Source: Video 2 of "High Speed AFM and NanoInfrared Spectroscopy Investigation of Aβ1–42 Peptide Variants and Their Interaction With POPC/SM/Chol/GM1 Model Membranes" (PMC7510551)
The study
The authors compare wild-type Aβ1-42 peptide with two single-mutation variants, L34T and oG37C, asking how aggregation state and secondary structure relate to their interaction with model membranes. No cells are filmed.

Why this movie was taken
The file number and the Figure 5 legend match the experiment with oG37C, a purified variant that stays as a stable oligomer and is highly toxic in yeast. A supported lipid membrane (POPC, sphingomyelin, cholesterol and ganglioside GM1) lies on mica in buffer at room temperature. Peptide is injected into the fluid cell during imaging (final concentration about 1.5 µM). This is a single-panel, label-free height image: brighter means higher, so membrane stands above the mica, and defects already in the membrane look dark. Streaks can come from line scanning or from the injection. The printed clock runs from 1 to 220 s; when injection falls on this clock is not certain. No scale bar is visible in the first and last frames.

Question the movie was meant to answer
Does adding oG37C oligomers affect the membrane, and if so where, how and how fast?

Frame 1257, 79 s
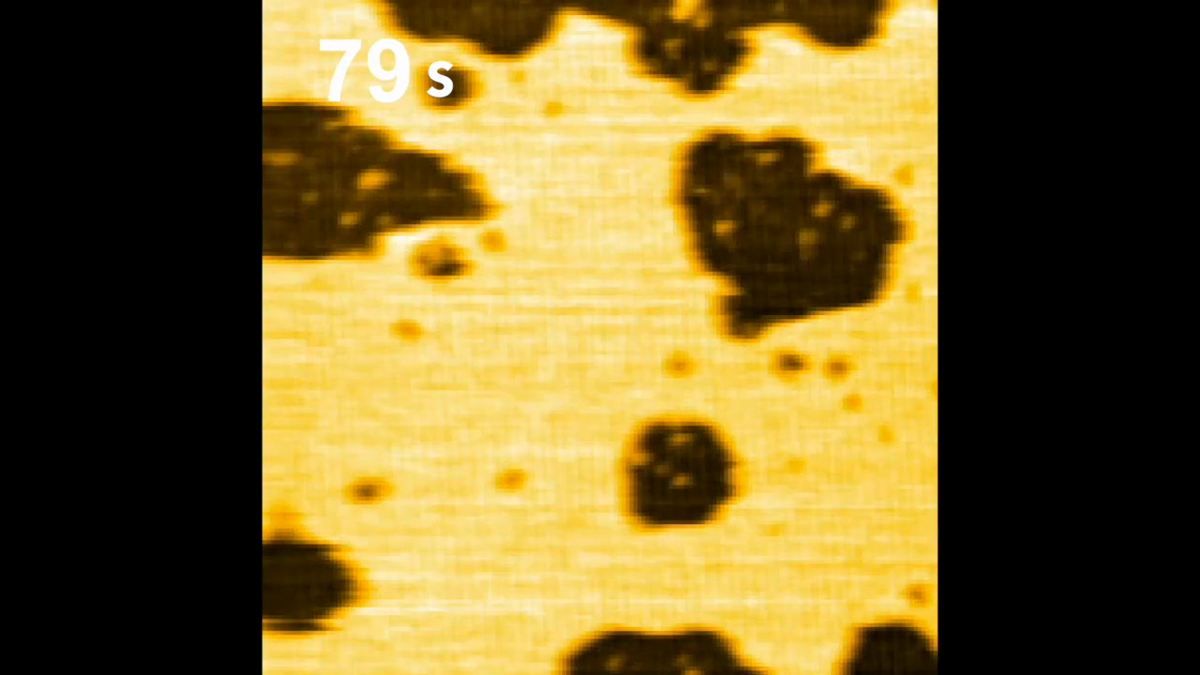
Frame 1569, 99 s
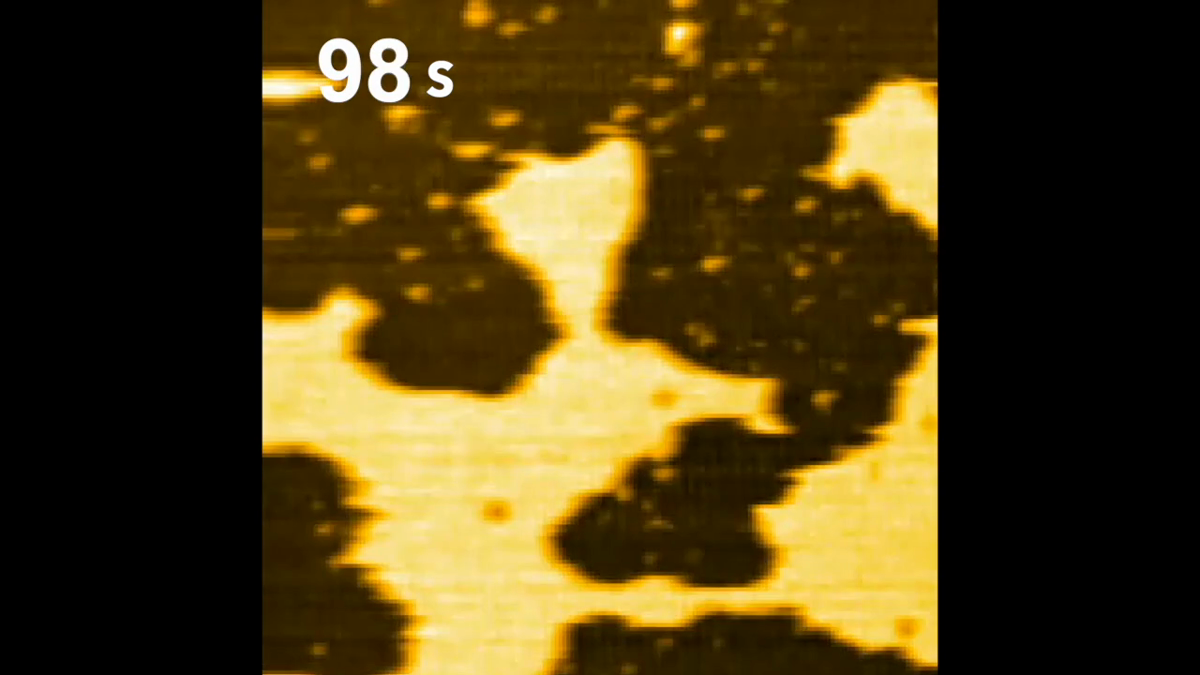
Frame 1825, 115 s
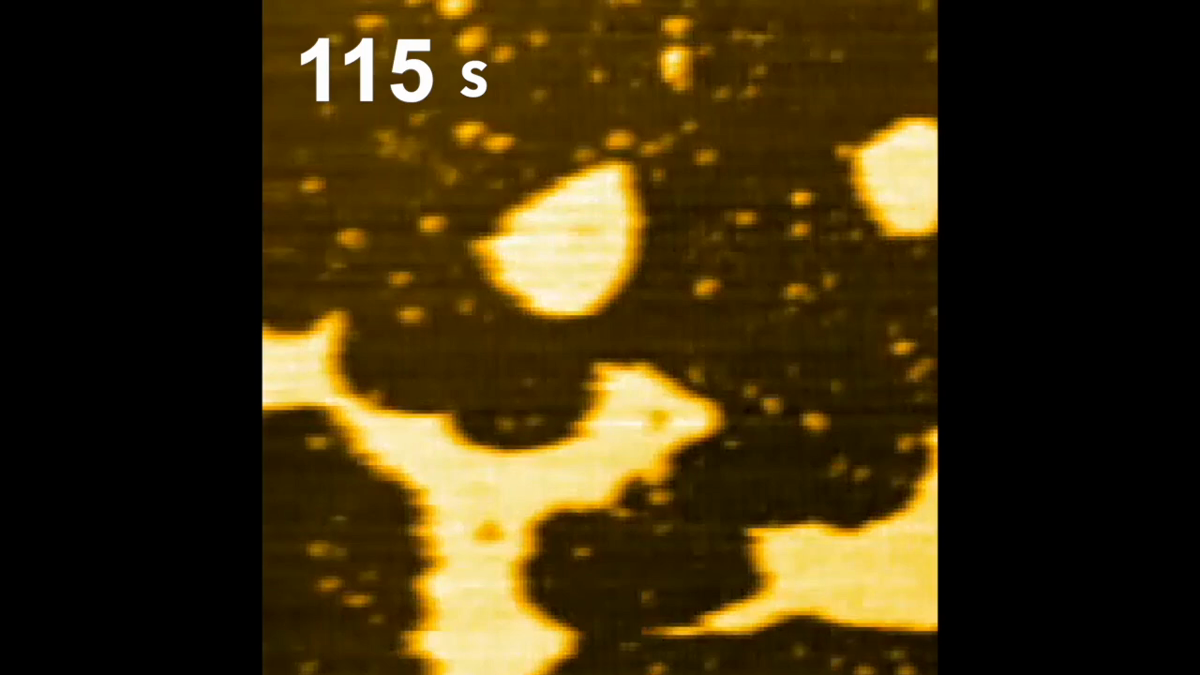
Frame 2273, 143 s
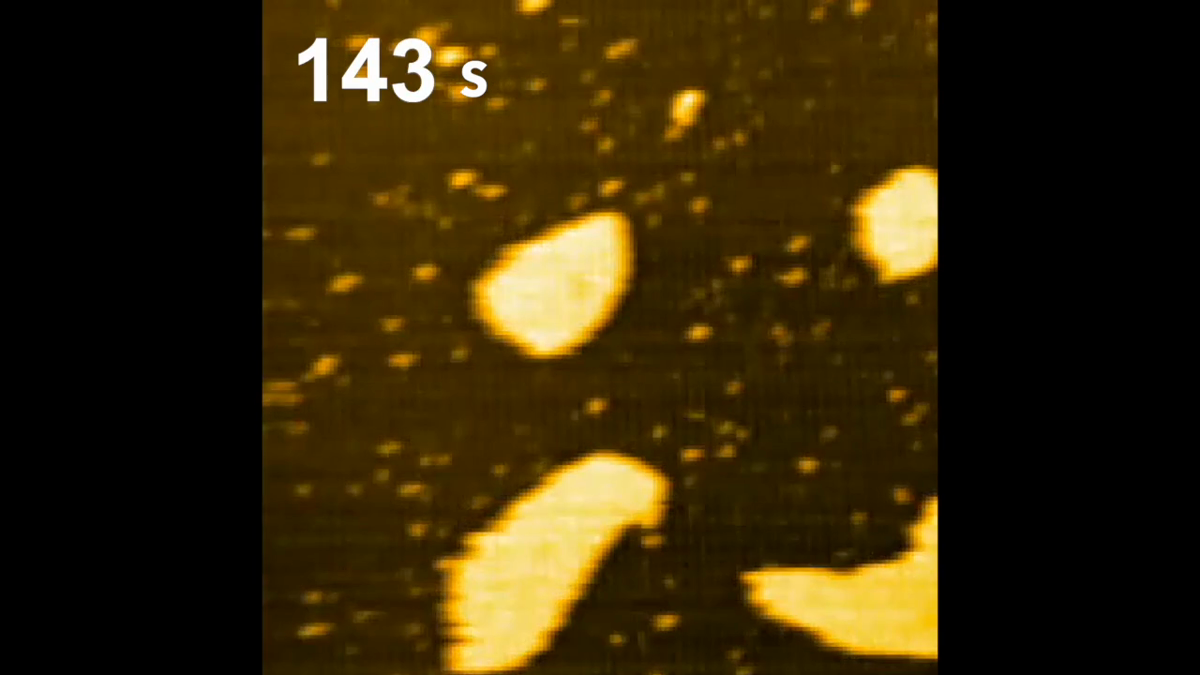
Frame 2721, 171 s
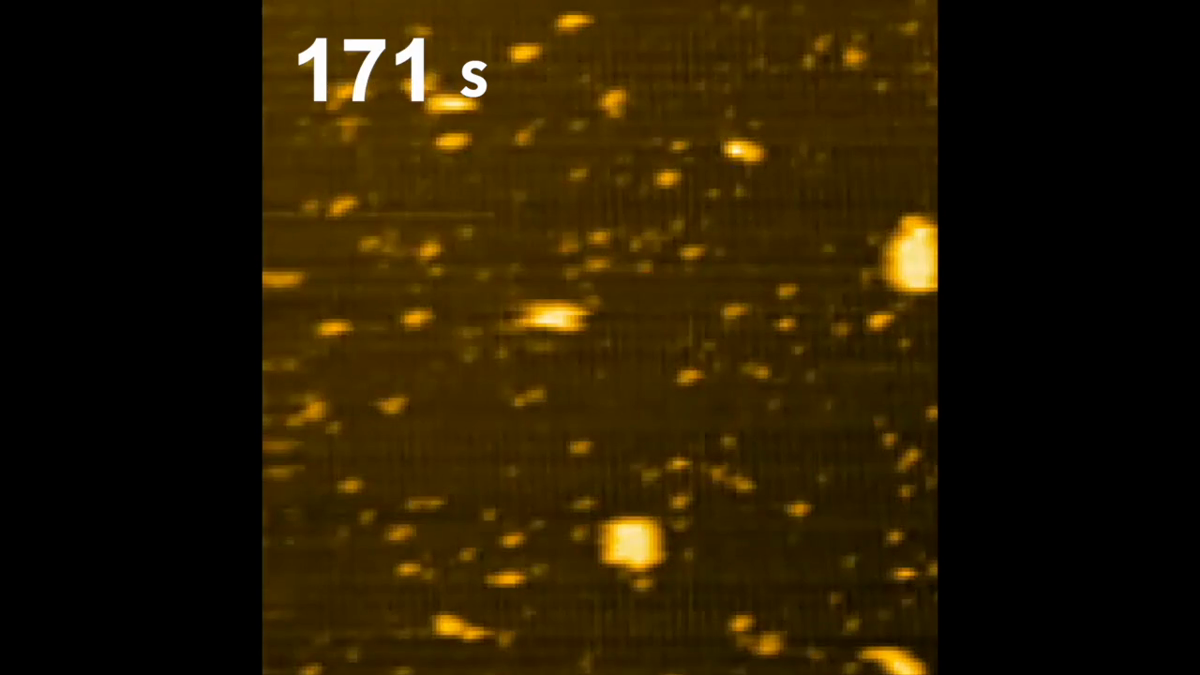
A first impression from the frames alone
One fixed floor particle appears to anchor the membrane rim for about 75 s, and the last central island ends beside it. In the close-ups, two small particles sit on the scalloped upper-left rim of the central hole from about 95 to 115 s. That stretch hardly moves while other rims retreat. One of the two can be followed with drift: it touches the arm's underside at 120-132 s, lies at the end of a small membrane nub at 143-151 s, and sits just under the rounded island at 157-171 s. It is still there at 176 s, when the island has shrunk. It can probably be traced back to a spot inside the hole at 76-79 s. The notes treat floor particles as residue. This sequence suggests that some act as pinning sites, deciding which rim holds and where the last bilayer survives. Chance proximity and slow retreat for another reason remain possible.

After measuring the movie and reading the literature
One membrane edge holds still beside a particle
In one movie of a dissolving model membrane, one edge stretch of roughly 50 nm stays put for over a minute and a half beside a fixed particle, but nothing measured shows that the particle is what holds it.

The decisive test, placing or removing a particle at an edge, cannot be run on these files, and no second oG37C movie is available. The field-wide substitute gave mixed results. The claim is therefore limited to one held edge in one movie, cause unknown.

What is seen. As oG37C oligomers dissolve the membrane, holes merge until islands remain. After correcting about 255 px of drift, the reader's particle is one object, fixed within about 0.65 px to the end of the movie. The edge stays 16-22 px, very roughly 14 nm, from its centre from 56 to 173 s. From 76 to 170 s this is the only edge arc that holds at 8 of 9 segmentation settings; at the strictest none does. From 57 s its persistence depends on threshold (6 of 9). In shorter windows other arcs hold as well, and the whole field slows between about 117 and 140 s.

What is untested is the cause, and several measurements speak against the particle as anchor. The image dips nearly to floor level between particle and edge, although tip blur leaves contact open. The held arc is about 60 px long and centred 25 px from the particle. A second particle beside the arc vanished at 112-116 s and its edge stayed for another 30 s. The last lipid shrinks to a brighter remnant about 40 nm away.

Do particles hold edges in general? With particles visible early, edges 14-22 px away stall more often than with shifted maps, even without this arc (0.624 vs 0.516 +/- 0.031). With all particles, later-seen particles or earlier rims, the differences are smaller and do not pass p = 0.05; planted spots are detected, so the test works. Of 158 particles that neighbour a rim, 49% do so for 10 s or less. The two that exceed 100 s are both in this arc; elsewhere the maximum is 71 s. Since 44-61% of rim pixels lie within 20 px of a particle, nearness is weak evidence.

Other movies cannot decide: 0 of 4 are usable.

The paper describes edge-driven, detergent-like dissolution; Fig. 5 shows this arc unmarked, and the passages read do not mention pinning. Its samples may be multilayered and were prepared with calcium. Pinning sites between stacked bilayers, presumably calcium bridges, are known, so a site beneath the membrane is plausible, by inference only. I put pinning by this particle at about 18%.

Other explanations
(a) The named particle pins the rim, ~18%. For: fixed particle, fixed rim, nub. In one form of the field-wide test, rims 14-22 px from particles seen by 75-100 s are more often static during 100-165 s: 0.647 vs 0.530 +/- 0.030 in 300 shifted maps, and 0.624 vs 0.516 +/- 0.031 without this arc; 6-14 px gives p = 0.04 and 0.03. Against: with all particles p = 0.19 at both distances; without the arc p = 0.08 and 0.26; particles seen by 115 s give p = 0.13 and 0.09; rims of 57-100 s give p = 0.06 and 0.06. No correction for multiple tests was made. The test detects planted spots (0.695 vs 0.455 +/- 0.064). Of 158 detected particles that ever neighbour a rim, 49% do so for 10 s or less in total; 2 of 158 reach 100 s, and both, the named one and a faint detection, sit in this same arc; outside it the maximum is 71 s.
(b) Pure chance proximity, ~25%: 44-61% of all rim pixels lie within 20 px of some particle. Of other arcs held at 76-100 s, none of 3 had an exposed particle within 20 px at the main setting, but at 141-158 s both of 2 others did: no consistent rule.
(c) Residue deposited where rims linger, ~5% for this particle (exposed by 75 s); it could explain part of the membrane-side association, 0.577 vs 0.479 +/- 0.037.
(d) Drift, segmentation or repeated-frame artefact, ~2%: particle fixed to <1 px while other rims move tens of px; repeats removed; result stable to most settings.

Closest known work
Nearest opened: PMC5102442. Same: local pinning sites hold retreating lipid on a support and leave threads; calcium bridges are the presumed cause, and the present sample was also deposited with CaCl2 and can be multilayer. Differs: spreading double bilayers, pins nucleate ruptures, confocal images and simulation. What is left as new: a single nanometre-scale held edge during peptide-driven dissolution, cause unknown. PMC11783366 (opened): HS-AFM of S100A8 dissolving bilayers from edges with particles on mica; the passages read do not discuss particles holding rims. PMC7510551 (opened): source. PMC12735085 (abstract only): edge erosion by Pep-1. Searches in checks found no direct report of particles pinning a supported-bilayer rim during dissolution.

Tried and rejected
Dwell of rims at particles vs random points: at 10 px longer (mean 10.4 vs 6.3, p = 0.001) and at 15 px p = 0.03, but particle and membrane blur together there; at 20 px no difference (p = 0.34). First rim-stalling test, with particles detected partly from late residues, looked positive; with separate detection it became mixed. Late bright spots as last-survival sites: 10 of 50 lie where membrane outlasted 150 s (12% of area), 3 of 50 past 165 s (4%), so no enrichment for the last stage, and remnants of lipid cannot be separated from particles. My earlier wording that no other stretch behaves this way was too wide: true for 76-170 s, not for shorter windows. The printed clock made a false stripe in the arrival map and was masked. Tests that could not be run: deliberate placement or removal of particles, identifying their material, and repetition in a second oG37C movie.

